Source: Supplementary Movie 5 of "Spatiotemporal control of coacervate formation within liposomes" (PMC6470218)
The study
The authors use a microfluidic chip to make cell-sized lipid vesicles (liposomes) and trigger liquid-liquid phase separation inside them by letting small molecules enter through α-hemolysin pores in the membrane. There are no living cells; everything is purified or synthetic.

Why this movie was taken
It is the long-term recording of the enzyme-driven system. The liposome contains the enzyme PNPase, short fluorescent RNA seeds (cy5-U20), spermine, dextran to make it sink, and α-hemolysin. UDP (15 mM final) is added outside; PNPase uses it to lengthen the seeds into polyU RNA, which can condense with positively charged spermine into droplets (coacervates). Red is the liposome membrane (rhodamine-labelled lipid); green is false colour for the cy5-labelled RNA. Wide-field fluorescence, single view, so out-of-focus objects blur. The printed clock runs from 0 to 213 min over 214 frames, about 1 min apart. Whether 0 min is the moment of UDP addition is not stated. Scale bar 5 µm.

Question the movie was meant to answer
How do the RNA signal and any droplet inside the liposome behave over several hours, in number, size, brightness and position?

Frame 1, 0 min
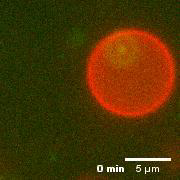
The liposome works as a roughly 9 µm reaction vessel. Its lipid membrane keeps in PNPase and growing RNA, while α-hemolysin pores, about 1.4 nm at their narrowest [PMC3913706], let UDP in. PNPase adds uridines from UDP to the cy5-U20 seeds and releases phosphate, which is small enough to leave through the pores. Short seeds bind spermine weakly, but a long polyU chain offers many negative charges to bridge, so past some length and concentration the RNA and spermine should separate into a dense liquid. The experiment asks whether this enzyme-made phase forms, merges and persists. Because cy5 sits on the seed, its signal reports where labelled RNA gathers, not how much uridine has been added.

At 0 min the membrane is a closed, round shell, so the compartment is intact. Its RNA is already gathered: a hazy disc about 4 µm wide with a central speck and faint rings lies near one side, the pattern of one compact body out of focus. The rest of the lumen is poor in RNA signal. In the authors' recording of condensation itself, the lumen starts evenly bright with RNA and several small bodies appear before one dominates. Here condensation is therefore probably well advanced already, although an RNA aggregate above or below the vesicle could look similar.

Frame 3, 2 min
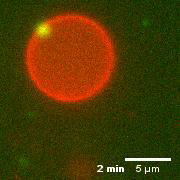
The labelled RNA is now in one compact body, most likely a polyU/spermine coacervate already present when recording began. The haze with its central speck persists at 1 min, then gives way by 2 min to a single bright, round spot about 1.4 µm wide at the membrane. A droplet above or below focus would produce such a haze, so the sudden brightening probably reflects a droplet moving into focus near the liposome's equator more than a burst of RNA synthesis. Rapid fusion of small droplets remains possible but is not needed to explain the change.

Brownian motion could carry a micron-sized droplet several micrometres within a minute, and the freely drifting liposome may also have rotated. The droplet overlaps the membrane without visibly deforming it, so contact is plausible but adhesion is unproven. The liposome's unchanged diameter shows no sign of rupture or marked swelling.

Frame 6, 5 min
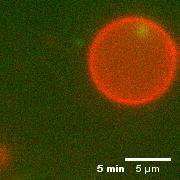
The liposome still holds one RNA-rich droplet, and the droplet keeps moving through three dimensions, probably by Brownian motion plus vesicle rotation. The compact body at the membrane becomes a haze about 3.5-4 µm wide with a central speck at 3 min. By 4 min the haze is wider and projects nearer the vesicle's centre, and by 5 min the droplet is a small spot again, inside the rim and dimmer than at 2 min. Dissolving and re-condensing within minutes is unlikely; changes of depth explain the sequence better. Dimming therefore cannot be read as RNA loss, nor can any growth by PNPase be measured yet.

From 2 to 4 min the haze widens as the droplet nears the projected centre, as it would if it followed the curved inner membrane. At 5 min the spot is as narrow as at 2 min but less than half as bright at its peak, with a faint broad skirt and no rings. That is probably the droplet out of focus on the other side of the focal plane, so its projected distance from the rim, about 1 µm, does not show that it has left the wall. The liposome itself travels about 7.5 µm in the last minute, probably helped by flow or stage drift, without changing size.

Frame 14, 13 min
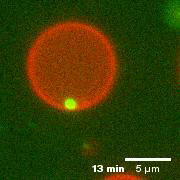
The liposome still holds a single RNA-rich coacervate, which seems to move along the inner membrane. At 6-7 min its signal is almost lost in a faint haze, yet by 8 min it is a sharp, bright spot about 1.3 µm wide at the rim. It stays within about 30° of arc there, soft but compact, until 11 min. It then spreads into a 4-5 µm haze nearer the vesicle's centre by 12 min and returns as a sharp spot at the rim by 13 min. Focus at the rim and blur further in are what a droplet following a curved wall would give. Weak wetting, or Brownian motion that happens to keep it near the wall, could both explain this, and vesicle rotation may add to it.

The two sharp views, 8 and 13 min, match in size, so PNPase-driven growth is not detectable. The droplet stays round and the membrane undeformed, arguing against strong wetting. A small vesicle touching the liposome at 8 min is gone at 9 min without visible fusion.

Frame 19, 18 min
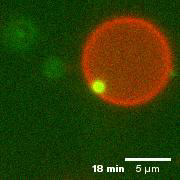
The liposome keeps one RNA-rich droplet that repeatedly returns to its inner wall, which supports weak association with the membrane. The droplet is sharp at the rim at 16 and 18 min, softer just inside it at 14 and 17 min, and almost lost in a haze further in at 15 min. Full recovery within a minute again points to movement out of focus rather than RNA loss.

In five of the six minutes sampled, the droplet occupies the same sector of the wall. A free micron-sized droplet in a watery lumen should scatter more widely, so its motion is probably slowed by the membrane or by the dextran-laden interior; slow vesicle rotation or a steady flow could also contribute.

Its diameter, still about 1.3-1.5 µm, shows no measurable growth by PNPase. A neighbouring liposome also shows a bright RNA-rich body at its rim at 15 min, so condensation is probably not peculiar to this vesicle. The main liposome drifts about 8 µm in the last minute, staying round and intact.

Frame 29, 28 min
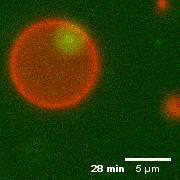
The coacervate now roams the whole inner surface of the liposome. After the sharp view at 18 min, it lies near one wall at 20 min, near the opposite wall a minute later, and back on the first side by 23 min. My earlier reading, that the droplet's motion is slowed and keeps it in one sector, does not hold for this interval. Brownian motion could cover these distances, perhaps with vesicle rotation.

The droplet's haze widens steadily as it projects nearer the vesicle's centre, from about 2 µm near the rim at 26 min to nearly 5 µm at 25 min. That is what a droplet sliding along a curved wall would give, so a mobile, weak membrane association remains likely. Settling of a denser droplet onto the lower wall could also contribute.

No second droplet appears, and without another sharp view, growth by PNPase cannot be judged. The liposome keeps its diameter, with no visible fusion with passing vesicles.

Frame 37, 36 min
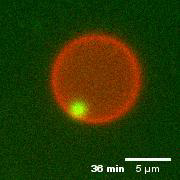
The coacervate survives a long stretch out of focus as a single body, so the dimmer phase was probably a change of depth, not RNA dissolving. At 29-35 min the labelled RNA shows only as a 5-6 µm haze around a speck roughly 2 µm from the liposome's projected centre. By 36 min it is a bright, round droplet at the wall, and the haze has gone.

These positions fit a droplet moving over the upper or lower cap of the vesicle and then sliding back to the equator. Settling may favour the lower cap, but for a droplet this small gravity is probably weak enough for Brownian motion to lift it again; a single view cannot tell the caps apart.

The droplet is now about 1.5-2 µm wide, overlapping earlier sharp views, so growth by PNPase remains unproven. A neighbouring vesicle overlaps the liposome's rim at 32 min and is separate by 33 min, without visible fusion or a lasting size change.

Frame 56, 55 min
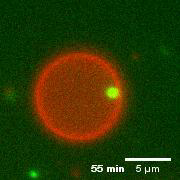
The enzyme-fed liposome is holding a steady state of one mobile RNA-rich coacervate, with no sign of further condensation. The droplet is sharp at the wall at 38, 41 and 42 min, and sharp against nearly the opposite wall at 55 min. In between, it passes through hazes that are widest, about 7 µm, at 44 and 48 min, where it projects only about 1 µm from the centre. That is again as expected for a body roaming a curved inner surface out of focus.

The sharp views put the droplet at about 1.3-1.5 µm, matching those at 8-18 min, so the larger width I gave at 36 min probably included slight defocus. Growth has therefore been small for some 45 min. PNPase may have slowed, or spermine or free RNA may be running short, but a one-third gain in volume would widen the droplet by only 10% and could go unseen.

No second droplet forms, and the membrane stays round with an unchanged diameter. An RNA-bright speck outside at 55 min is of unknown origin.

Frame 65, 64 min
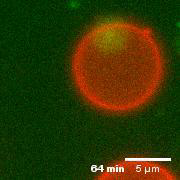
The coacervate travels from the liposome's equator to one of its poles and back partway, twice nearing the pole, so droplet and liposome look like the same two-phase system in a new arrangement. The droplet is still compact at the wall at 56 min, but by 58 min its signal is a haze filling most of the lumen, the widest yet, with a speck near the projected centre. The haze narrows to about 4 µm as the droplet moves outward by 61 min, widens again at 62 min with the speck near the centre, and is narrow near the rim at 64 min.

Blur that tracks distance from the centre strengthens the case for a droplet following the curved wall. A lumen-wide signal could have meant dissolving RNA, but its relocalisation by 60-61 min argues against that. Brownian motion and vesicle rotation could both drive the trip.

RNA-bright particles of unknown origin pass outside, one touching the rim at 60 min without visible fusion. At 64 min a small lipid-rich body sits on the membrane, probably a docked vesicle or lipid aggregate. Droplet growth cannot be judged here.

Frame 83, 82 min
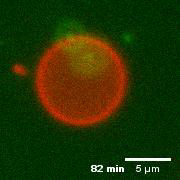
The liposome's one coacervate stays near one side for several minutes and then makes a round trip across its lumen in about two. From 64 to 72 min every view puts the droplet in the same half of the vesicle, sharp and bright beside the wall at 67 min. At 73 min it is a dimmer, compact spot near the opposite wall, and by 74 min it is back on the first side. It is sharp at the rim again at 78 min and, by 82 min, projects further inward as a haze about 5 µm wide. Brownian motion, with or without vesicle rotation, is fast enough for this; the pause could be chance or a weak hold at the membrane.

The sharp views give about 1.3-1.4 µm, so PNPase-driven growth remains undetected over roughly an hour, although a modest gain in volume would be missed.

A second, ringed RNA haze straddles the rim at 79 min, and another does so at 82 min. Because much of each lies outside the membrane, and compact RNA-rich bodies pass outside at 70-81 min, they are probably external particles out of focus; a second internal droplet is not excluded. Coacervates released from burst liposomes are one possible source.

The lipid body on the membrane at 64 min is no longer seen at 67 min, so docking may have been brief. The liposome keeps its size.

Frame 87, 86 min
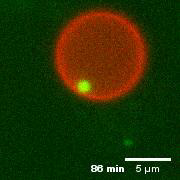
The coacervate crosses the liposome from one wall to nearly the opposite one in about three minutes, probably by Brownian motion over one of the caps, with vesicle rotation possibly helping. It is a soft, compact body near the wall at 83 min and a haze about 3 µm wide at 84 min. By 85 min it is a faint 5-6 µm haze around a speck just past the projected centre, and at 86 min a sharp, bright droplet at the far wall. Blur again grows with distance from the rim, supporting mobile association with the curved membrane over free wandering through the lumen.

The droplet is about 1.4 µm wide, matching sharp views back to 8 min. A doubling of volume would widen it by a quarter and would probably show, so any net growth by PNPase since then has been modest.

The second haze at 82 min is gone a minute later, favouring an external particle. Another RNA-bright particle touches the rim at 85 min but is not there at 86 min, so no lasting docking is seen.

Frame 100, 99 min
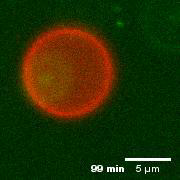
The liposome's single coacervate makes almost a full tour of the inner wall, which strengthens the case for weak membrane association. From its place at the rim at 86 min it moves on to a sharp view at the rim in another sector at 89 min, with a 3.5 µm haze in between. It crosses the far half as a 4.5 µm haze at 90 min and is sharp at the rim at 92 min. It is sharp there again at 95 min, about 65° further along. All the sharp views lie at the wall. A droplet wandering freely through the lumen should sometimes be sharp near the middle, and none is. Brownian motion is fast enough for this tour, and vesicle rotation may contribute.

By 97-99 min the labelled RNA is a 5.5-6.5 µm haze that shifts from one half to the other. The membrane keeps its contrast and diameter, so the droplet itself has probably moved in depth, over a cap; dissolution is less likely.

The sharp droplet measures about 1.4 µm, so growth by PNPase remains unproven, and no confirmed second internal droplet appears. An RNA-bright particle beside the rim at 97 min does not remain there at 99 min.

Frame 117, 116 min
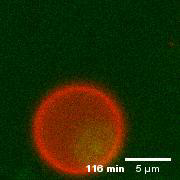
The liposome still holds one coacervate, which lingers mostly along one side of the vesicle and then slides round to the other. From 99 to 114 min it returns again and again to the same half, interrupted by near-central views at 103 and 107 min. It then moves along the wall through an intermediate sector at 115 min and shows as a haze about 5 µm wide in nearly the opposite sector at 116 min, two minutes after leaving. Chance Brownian pauses, or a membrane contact that holds briefly and then slides, could both produce this; the liposome also drifts over 4 µm from 113 to 116 min, so rotation may contribute.

At 110 min the droplet is sharp and round, its centre about 0.8 µm inside the undeformed membrane. That places it just touching the inner face, which fits weak wetting rather than spreading. Its width, about 1.5 µm, overlaps earlier sharp views, so growth by PNPase is still not resolved.

RNA-bright bodies without visible lipid signal pass outside. One touches the rim at 105 min and is still nearby at 106 min but absent by 108 min, so it shows no lasting adhesion or uptake.

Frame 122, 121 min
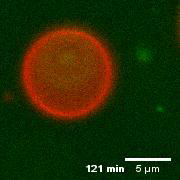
The coacervate passes over a pole of the liposome twice in about four minutes, again without dissolving. It projects roughly 2.6 µm from the vesicle's centre at 117 min, and at 118 min its signal is a lumen-wide haze around a speck almost at the centre. By 119 min it has gathered into a brighter body about 3.5 µm wide near the opposite wall. It is back near the centre as a lumen-wide haze at 120 min, and slightly off centre at 121 min.

Both central views are similarly blurred, as a droplet held against a curved wall would be; one free in the lumen could sometimes cross the centre in focus. Brownian motion could carry it this far within a minute, so the actual path is unresolved and vesicle rotation may contribute.

Without a sharp view, growth by PNPase cannot be judged. RNA-bright particles without visible lipid pass outside at 119-121 min, possibly coacervates from burst liposomes, while this membrane stays round and unchanged in size.

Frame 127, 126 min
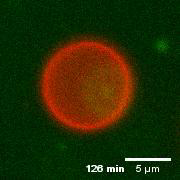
The liposome's labelled RNA is still condensed in one coacervate, which rests at the wall and then slides along it. By 122 min the lumen-wide haze is replaced by a sharp, bright droplet and the lumen beyond it clears, so the haze came from this droplet out of focus, not from RNA dissolved through the lumen.

The droplet keeps nearly the same place on the wall at 123 min while the liposome drifts about 2 µm, then lies some 65° further round by 124 min. Its centre sits roughly 0.6-0.8 µm inside an undeformed membrane at all three times, about one droplet radius, which fits touching without spreading. A brief hold and release, chance Brownian pauses or vesicle rotation could each explain the rest and jump. At 125-126 min it is again a 5-6 µm haze further inward.

The droplet's width, about 1.3 µm, shows no clear growth by PNPase after two hours, though slow addition would be missed. An external RNA-bright particle touches the rim at 125 min but not at 126 min.

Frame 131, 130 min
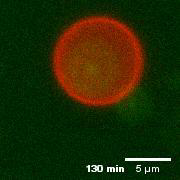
The liposome still holds a single fluid RNA/spermine coacervate, which moves from a cap to the equator and back over a cap without dissolving. From 126 to 128 min it is a 4.5-6 µm haze projecting 2-2.5 µm from the vesicle's centre. At 129 min it is a sharp, bright droplet near the wall while the rest of the lumen clears, showing that the labelled RNA was never spread through the lumen. By 130 min it is again a haze about 6 µm wide, only about 1 µm from the centre on the opposite side.

That last shift is over 4 µm within a minute, a plausible Brownian distance even with some dextran drag, so any hold by the membrane must let the droplet slide. The sharp droplet's centre sits about 1 µm inside the membrane: contact is possible, but a small gap is not excluded. Its width, roughly 1.4 µm, still shows no clear growth by PNPase.

The haze outside the rim at 130 min is probably an external RNA-rich particle out of focus.

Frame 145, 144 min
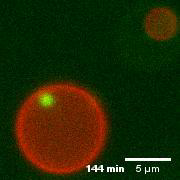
The coacervate circulates near the liposome's wall, mostly close to its equator, so gravity is not pinning it to the bottom. A denser droplet should favour the lower cap, but in this one thermal motion, helped by weak membrane contact and the dextran-raised density of the lumen, probably outweighs sinking. It leaves the equator briefly, as a haze about 4 µm wide at 134 min and 5.5 µm at 136 min.

The droplet lies near one wall at 132 min and nearly opposite by 135 min. It stays in that side's sectors until 140 min, over a spread of about 80° of arc, then passes back through 141 min to the first side by 142 min. It is sharp there at 144 min. Dwelling and then crossing fits a weak, reversible hold, although vesicle rotation or chance could contribute.

At 139 and 144 min its centre sits about 0.7-1 µm inside the undeformed membrane, and its width, 1.2-1.4 µm, still shows no clear growth by PNPase. A smaller liposome passing at 144 min carries only hazy RNA signal, either uncondensed RNA or an out-of-focus droplet.

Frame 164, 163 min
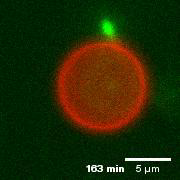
The coacervate moves over the liposome's caps repeatedly and still returns to its wall as one body. At 147, 154 and 163 min its signal is a haze across most of the lumen around a speck only 1-1.5 µm from the centre. Between these it is a 4-5 µm haze beside one wall at 150 min and a compact body there at 151 min. It is compact at another wall at 157 min, and a haze in the opposite half three minutes later. Compact at the rim and broad when near the centre, it still behaves like a droplet that keeps close to the wall.

An RNA-rich body outside the liposome looks like a round haze with a central speck at 154 and 155 min, and probably the same body is bright and compact from 158 to 161 min. That supports defocus as the cause of the internal hazes. Lipid-rich material is attached to it at 158-160 min, and it first appears beside a larger neighbouring liposome at 153 min. It could be a condensate carrying membrane remnants, perhaps from a burst liposome, but no rupture is seen. It touches the main liposome's rim at 158 min, is clear of it a minute later, and an RNA-rich body, probably the same one, lies beside the rim at 163 min, with no visible uptake or membrane deformation. Droplet growth by PNPase cannot be judged here.

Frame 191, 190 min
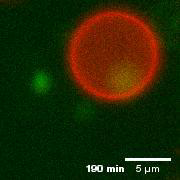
The coacervate leaves the wall and begins to float through the liposome's interior, a clear change in its behaviour. Until about 178 min it still fits a body on the wall: a lumen-wide haze at 168 min near the centre, then a sharp droplet at the rim at 172, 176 and 177 min, about 0.5-0.9 µm inside the membrane. From 179 min it is compact well inside. At 181 min it is sharp although it projects only 1.5 µm from the vesicle's centre, and at 184 and 186 min it is about 2 µm wide at 1.3 and 0.8 µm. A droplet on a cap blurred to about 6-7 µm at such positions before, so this one lies within the lumen. The membrane keeps its usual contrast and diameter at 181 and 184 min, so a shifted focal plane does not explain those views; at 186 min it may contribute. By 190 min the droplet is a 3 µm haze nearer the wall.

The hold at the wall has probably weakened, leaving Brownian motion free to carry the droplet inward. Slow shifts in the droplet's charge or in the RNA-to-spermine balance could do this, but nothing here reports them. A small lipid body on the rim at 172 and 176 min is not seen at 181 min. The sharp droplet's width, about 1.3-1.4 µm, shows no clear PNPase-driven growth.

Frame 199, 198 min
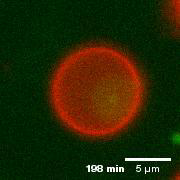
The liposome's coacervate keeps diffusing through the whole lumen, away from the wall it had followed for most of the recording. At 191 min it is sharp and round, about 1.3 µm wide, with its centre roughly 2 µm inside a sharply focused equatorial membrane. That leaves more than 1 µm of watery interior between them, so the droplet is not attached.

The droplet then blurs to about 4.5 µm at 192 min, is compact again at 193 min about 2.5 µm from the centre, and spreads to hazes just under 5 µm wide at 194 and 195 min, the second near the centre. It is sharp again inside the lumen at 196 min and near the wall at 197 min, and blurred further in at 198 min. Near the centre its haze is narrower than the 7 µm or more it reached on the caps, so it probably stays closer to mid-depth. Brownian trips in depth fit this better than repeated dissolution. Its width still matches earlier sharp views, showing no clear growth by PNPase after three hours.

The whole view, membrane included, is dimmer at 197 min and recovers a minute later, so that is not lipid loss.

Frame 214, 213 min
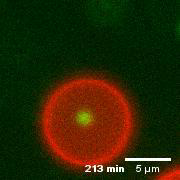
The liposome ends the recording with one RNA-rich coacervate, now floating free in the lumen. At 211 and 213 min the droplet is sharp and round only about 1.4 and 0.6 µm from the centre of a vesicle some 9 µm wide. The membrane keeps nearly its full equatorial diameter, so a droplet on a cap, about 4 µm away in depth, should be badly blurred. It is also compact well inside the lumen at 199 and 207 min. In the first three hours it was rarely compact so near the centre, which suggests a real loosening from the wall rather than luck. Wall approaches still happen, as at 202 min, but they are transient.

The droplet crosses from one half at 203 min to a wide haze in the other at 206 min, then is sharp back in the first half by 208 min, about 1.5 µm inside the membrane. Its width, about 1.4-1.5 µm, still shows no resolvable growth by PNPase. Most visible condensation probably preceded the recording, with substrate, spermine or enzyme activity possibly limiting since. External RNA-bright particles at the rim at 203 and 210 min are absent in the next views, without visible uptake.

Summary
The liposome works as a closed reactor. UDP can enter through α-hemolysin pores, PNPase adds its uridines to the cy5-U20 seeds, and the long, negatively charged polyU condenses with spermine into a dense liquid. The membrane retains the enzyme and the long RNA.

The labelled RNA is already one out-of-focus body at 0 min and a compact droplet at 2 min, in a lumen otherwise poor in RNA, so condensation itself probably preceded the recording. The authors' separate recording of condensation starts instead from an evenly bright lumen. The coacervate remains a single body until 213 min inside a round membrane of unchanged diameter, about 9 µm. It wanders constantly: sharp at the wall at 86 min, lost in a wide haze at 130 min, sharp near the centre at 213 min. It re-gathers within a minute (121-122 and 128-129 min), so the haze is a droplet out of focus, not dissolving RNA.

Its motion has two phases. Until about 178 min blur grows steadily with projected distance from the rim, as for a droplet sliding along the curved inner wall; in about 95% of views it fits a position near that wall. From 179 min it is often compact deep inside the lumen (181, 191, 211, 213 min), while the membrane's focus and diameter are unchanged. It has therefore come off the wall and diffuses through the volume.

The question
The movie answers most of it. Number: one persistent droplet, with no division and no confirmed second internal droplet; extra hazes straddle the membrane and are probably outside (79, 82 min). Position: along the wall for three hours, then throughout the lumen. In the first phase it keeps about 45% of its position from one minute to the next, which for sliding on a sphere implies a diffusion coefficient near 0.1 µm²/s, about three times slower than a similar sphere in water; vesicle rotation is included in that figure. Size: the sharpest views are 1.2-1.4 µm wide in every hour, so no growth is resolved. The brightest early views are saturated, which widens them and could hide a gain of some 10-20% in width. Brightness: peak signal swings with focus, but signal summed over moderately blurred views falls by about a quarter. The surrounding background falls too, which fits bleaching rather than RNA loss. The movie does not show droplet birth, and cannot prove PNPase activity during it without a control lacking UDP.

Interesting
1. The droplet lets go of the wall after about three hours. I am fairly confident of the change, which rests on one vesicle, and not of its cause. For spermine/polyU droplets in another study, adhesion ranged from none on neutral lipid to weak and then strong as cationic lipid was added, and it also depended on the spermine/polyU ratio [PMC9354246]. A slow change in RNA, spermine or salt could therefore release it. Three-dimensional tracking while varying lipid charge or spermine, with membrane markers to separate vesicle rotation, would test this.

2. The droplet touches the wall without spreading. The membrane stays undeformed, and sharp views at 8-177 min place the droplet's centre about 0.3-1 µm inside it. This fits weak adhesion or near-wall confinement; sinking alone does not explain the many equatorial views. Confidence is moderate.

3. RNA-bright particles pass outside (86, 119-121, 153-163 min), with no visible uptake. Most show no lipid, but one carries lipid-rich material at 158-160 min, so debris from a burst liposome is possible. Their existence is certain, their origin a guess. Purified liposomes, RNase outside and photobleaching recovery would help distinguish these.

